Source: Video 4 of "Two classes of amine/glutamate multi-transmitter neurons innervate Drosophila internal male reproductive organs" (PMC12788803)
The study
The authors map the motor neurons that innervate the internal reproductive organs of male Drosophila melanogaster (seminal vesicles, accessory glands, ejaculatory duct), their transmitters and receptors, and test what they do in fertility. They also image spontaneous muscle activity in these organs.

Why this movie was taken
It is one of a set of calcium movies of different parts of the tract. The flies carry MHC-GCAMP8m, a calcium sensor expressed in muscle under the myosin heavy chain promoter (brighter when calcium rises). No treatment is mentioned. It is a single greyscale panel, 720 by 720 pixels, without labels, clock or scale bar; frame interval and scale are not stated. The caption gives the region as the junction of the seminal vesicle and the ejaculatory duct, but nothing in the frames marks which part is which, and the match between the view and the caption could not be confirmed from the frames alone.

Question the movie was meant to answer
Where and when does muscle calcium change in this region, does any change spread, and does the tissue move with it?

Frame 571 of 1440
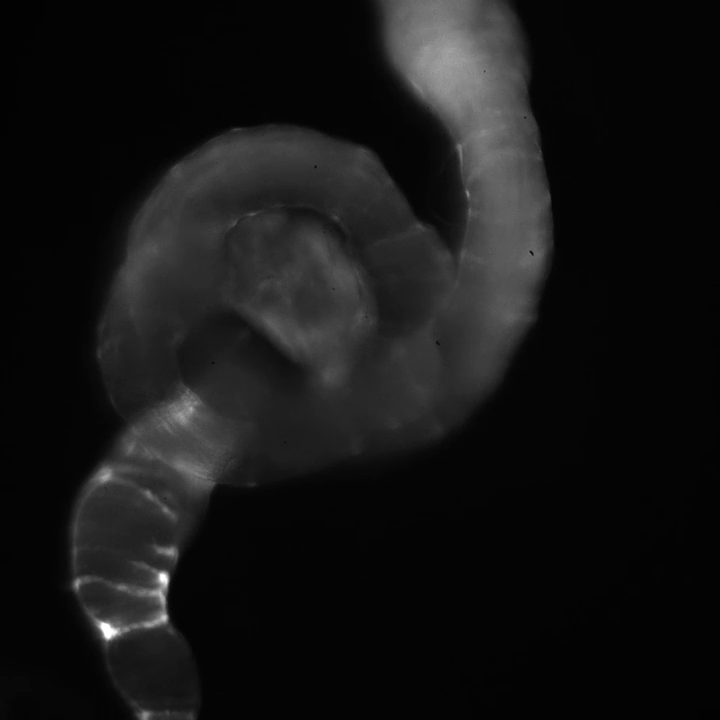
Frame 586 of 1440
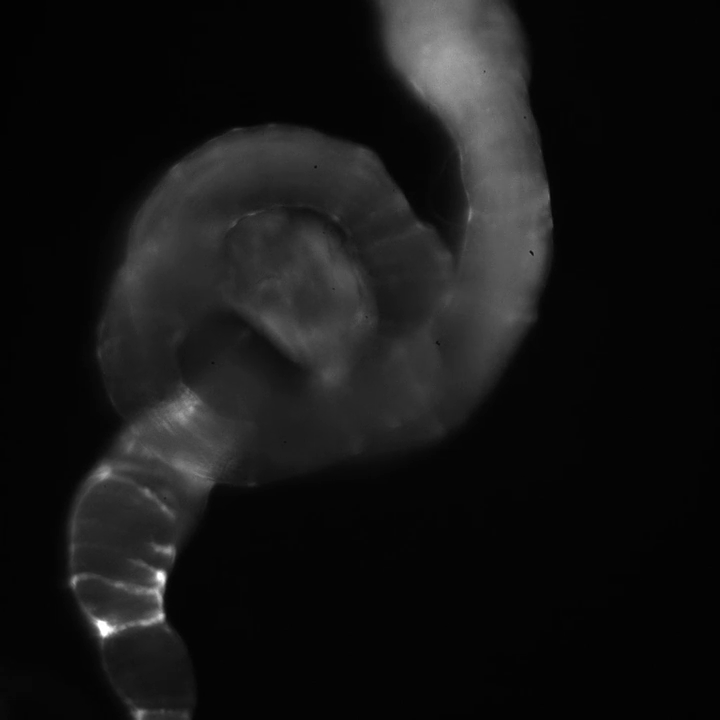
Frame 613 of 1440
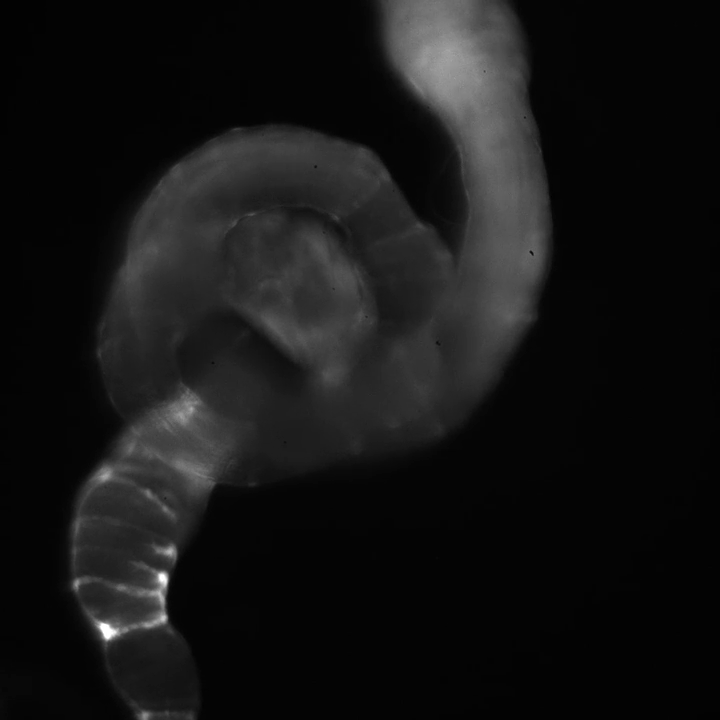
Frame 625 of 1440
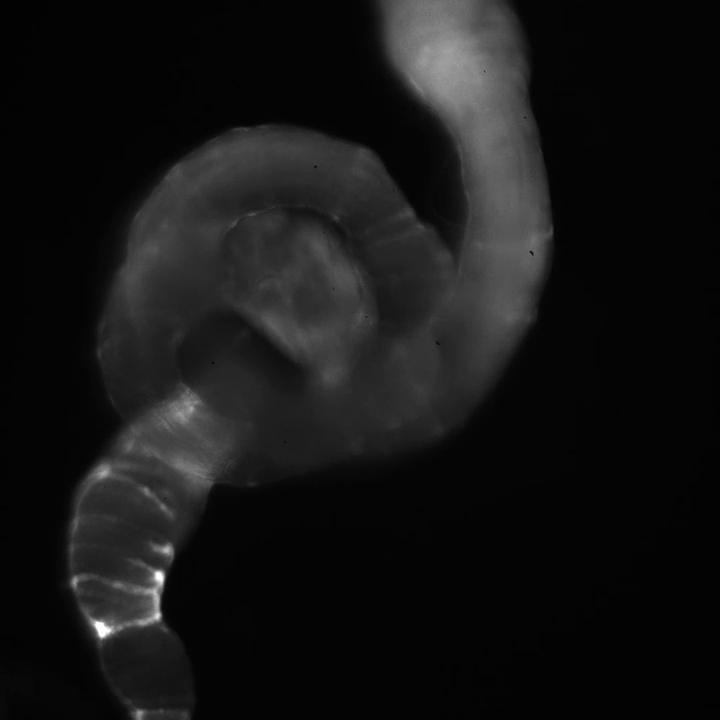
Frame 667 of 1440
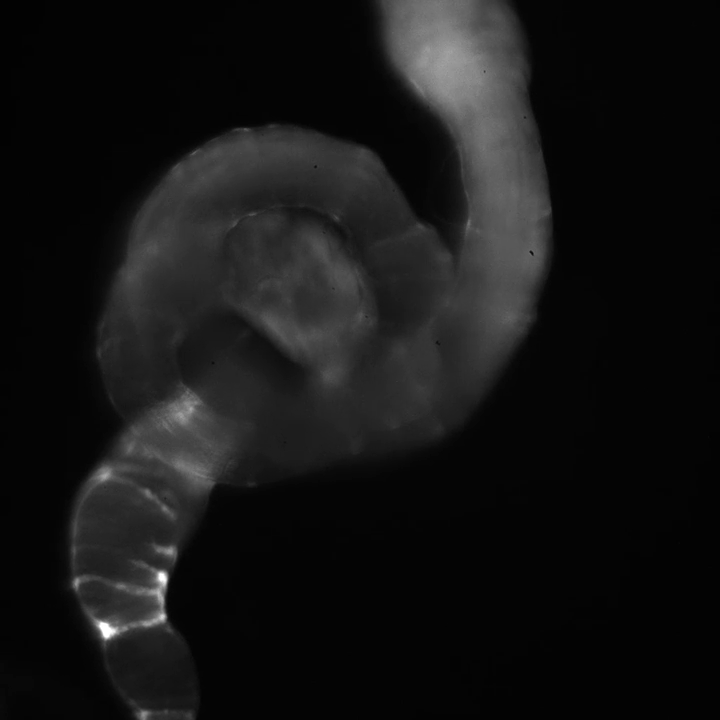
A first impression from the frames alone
One fibre group fires, narrows the tube by about 6% and carries it past rest toward the convex side. Seen: several normally dim lines brighten from about 619. The wall there narrows by about 4% by 625 and about 6% by 637, with the concave wall drawn in more. The far part moves beyond its earlier resting position toward the convex side, and wall and position recover as the signal fades. Inference: this is the clearest calcium-to-movement coupling in the movie, and its direction is opposite to the usual swings. The tube may therefore be moved by two opposing influences, an unseen concave-side pull and a local convex-side one. Uneven or oblique fibre geometry could explain why a ring squeeze also bends the tube. Only one such strong event is seen, and it starts just as a swing peaks, so recoil contributes to an unknown extent.

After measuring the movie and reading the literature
Ring muscles fire, squeeze and shift a tube
In one event in one movie of a fly male reproductive tract, ring-like muscle fibres brighten with calcium, the tube narrows there by 4-6% about five frames later, and its far part goes briefly past its recent resting position; what causes that extra movement is untested.

The tests that would show cause (local activation, fibre geometry in three dimensions) cannot be run here, so what follows is timing in one event.

The narrow banded tube is wrapped by ring-like muscle fibres. After motion correction, calcium activity there is a small number of isolated firings, each limited to one or a few rings. The event the first reader picked is real. Calcium at y 588-618 is flat to frame 616, rises 5.6% at 619 and peaks near 10% at 628. The tube narrows by 4.3% from rest, or 5.7% from its swing peak, and largely recovers by 661. Half-rise of calcium is at 618.7 and of narrowing at 623.9. A brighter wall would make a thresholded tube look wider, so narrowing is not a brightness effect; focus was not measured.

The far part goes from +4.8 to -3.75 px: 3.4 px past the pre-swing position and 1.6 px past the lowest earlier rest. This happens in 1 of 8 swings. In the 4 swings where the band was measured dark there is no overshoot; in the 3 where it was active, there is one. The return begins like any other, then runs 3-4 px further. Best reading: elastic return plus a local squeeze. Neither of the first reader's refutation criteria was met at 3-frame sampling.

Evidence against: the return is half done before the narrowing is half done; the same level fired at about frame 40 with little squeeze and no overshoot; rest position drifts, and the tube later rests this far over anyway. Only 4 of 8 other firings narrow the tube by at least 1%, without a random-window null. In movies 5 and 7 a delayed negative correlation exists but lag 0 is positive.

It is not one fibre group alone: two groups further up pass threshold at 595 and 607, the first weakly. This resembles a short spread down the tube, but that test was made after the fact. Steering by the side of the ring that fires is contradicted by the firings at 778 and 1287. 'Two opposing influences' remains a guess: no puller is seen.

The paper describes waves coinciding with contraction and weak random contractions, without these measurements in the passages read. Calcium-triggered squeezing by ring muscle is known, as are independent rhythms in reproductive muscle. This is a single new example of a known thing. The file captioned Video 6 looks like the SV/ED junction and Video 4 does not, so the organ should not be assumed from the caption.

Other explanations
(1) Pure recoil of the swing, about 10%: seven other swings, 2.7-7.0 px above their starting position, never overshoot (0 of 7), and recoil alone does not explain local narrowing; but the return does start at an ordinary rate and precedes the narrowing half-time. (2) Threshold or focus artefact, about 3%: brighter walls would widen a thresholded outline, yet it narrows; a gradient edge agrees; no duplicated frames. Focus itself was not measured. (3) Sequential firing of several groups (595, 607, 619) moves the tube together, about 45% as a contributor and compatible with the best explanation: the near block (y 450-520) also ends at -1.7 px, about 0.5 px beyond its rest at 560 read from the plot, while the 560-640 block goes 2.0 px further than the 500-580 block. (4) An unseen active pull from the convex side, about 15%: nothing seen, and swings have no consistent calcium source in view. (5) Tilt during swings, a partial contributor: swings alone widen the apparent outline by about 1-1.5%, so net narrowing from rest is 4.3% by threshold rather than 6%.

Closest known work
Nearest: PMC12788803 (opened in passages), the source of this movie: calcium waves coincide with contraction and local weak random contractions are described in words. Left as new: only the numbers for one event (calcium-to-width lag, 4-6% narrowing, sideways overshoot). PMC9275821 (opened in passages, Drosophila embryonic midgut): GCaMP pulses in muscle, localised to constrictions, trigger constriction; same calcium-to-squeeze link, but developmental and lasting folds, no bending past rest in the passages read. PMC1526757 (opened in passages, Drosophila female tract): circular striated muscle without longitudinal fibres, independent myogenic rhythms, and movements that are mechanically coupled rather than local contractions; no calcium imaging of single rings in the passages read. PMC10146185 (opened in passages, Rhodnius male tract): spontaneous myogenic SV, AG and ED contractions; authors suggest fibre layout allows waves or twisting. PMC12324174 (preprint of the source, not opened). Norville et al. 2010 (nerve-independent ED peristalsis, cited in the source) was not retrieved.

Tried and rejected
The first displacement script failed on an unsupported option and was replaced by plain cross-correlation of band-passed blocks. The lab-frame intensity kymograph was dominated by movement at y 570-640; motion correction removed most of it, though y about 635 and 710 remain contaminated and were not used. The 'wide tube' block shifts jump between values and were not used. Movie 3 width was unusable. The movie 7 gland gave no valid rows. A distalward-sequence test on 12 hand-listed onsets gave 3 pairs (time shuffle p 0.002, position shuffle p 0.011), but windows were chosen after seeing the data, so it is only suggestive. No common calcium source for the swings was found in seven swing onsets. Side-of-ring steering was considered and rejected as a rule: 2 of 5 contrasts go against it. Not run: random-window null for narrowing, lag without the main event, focus measure.

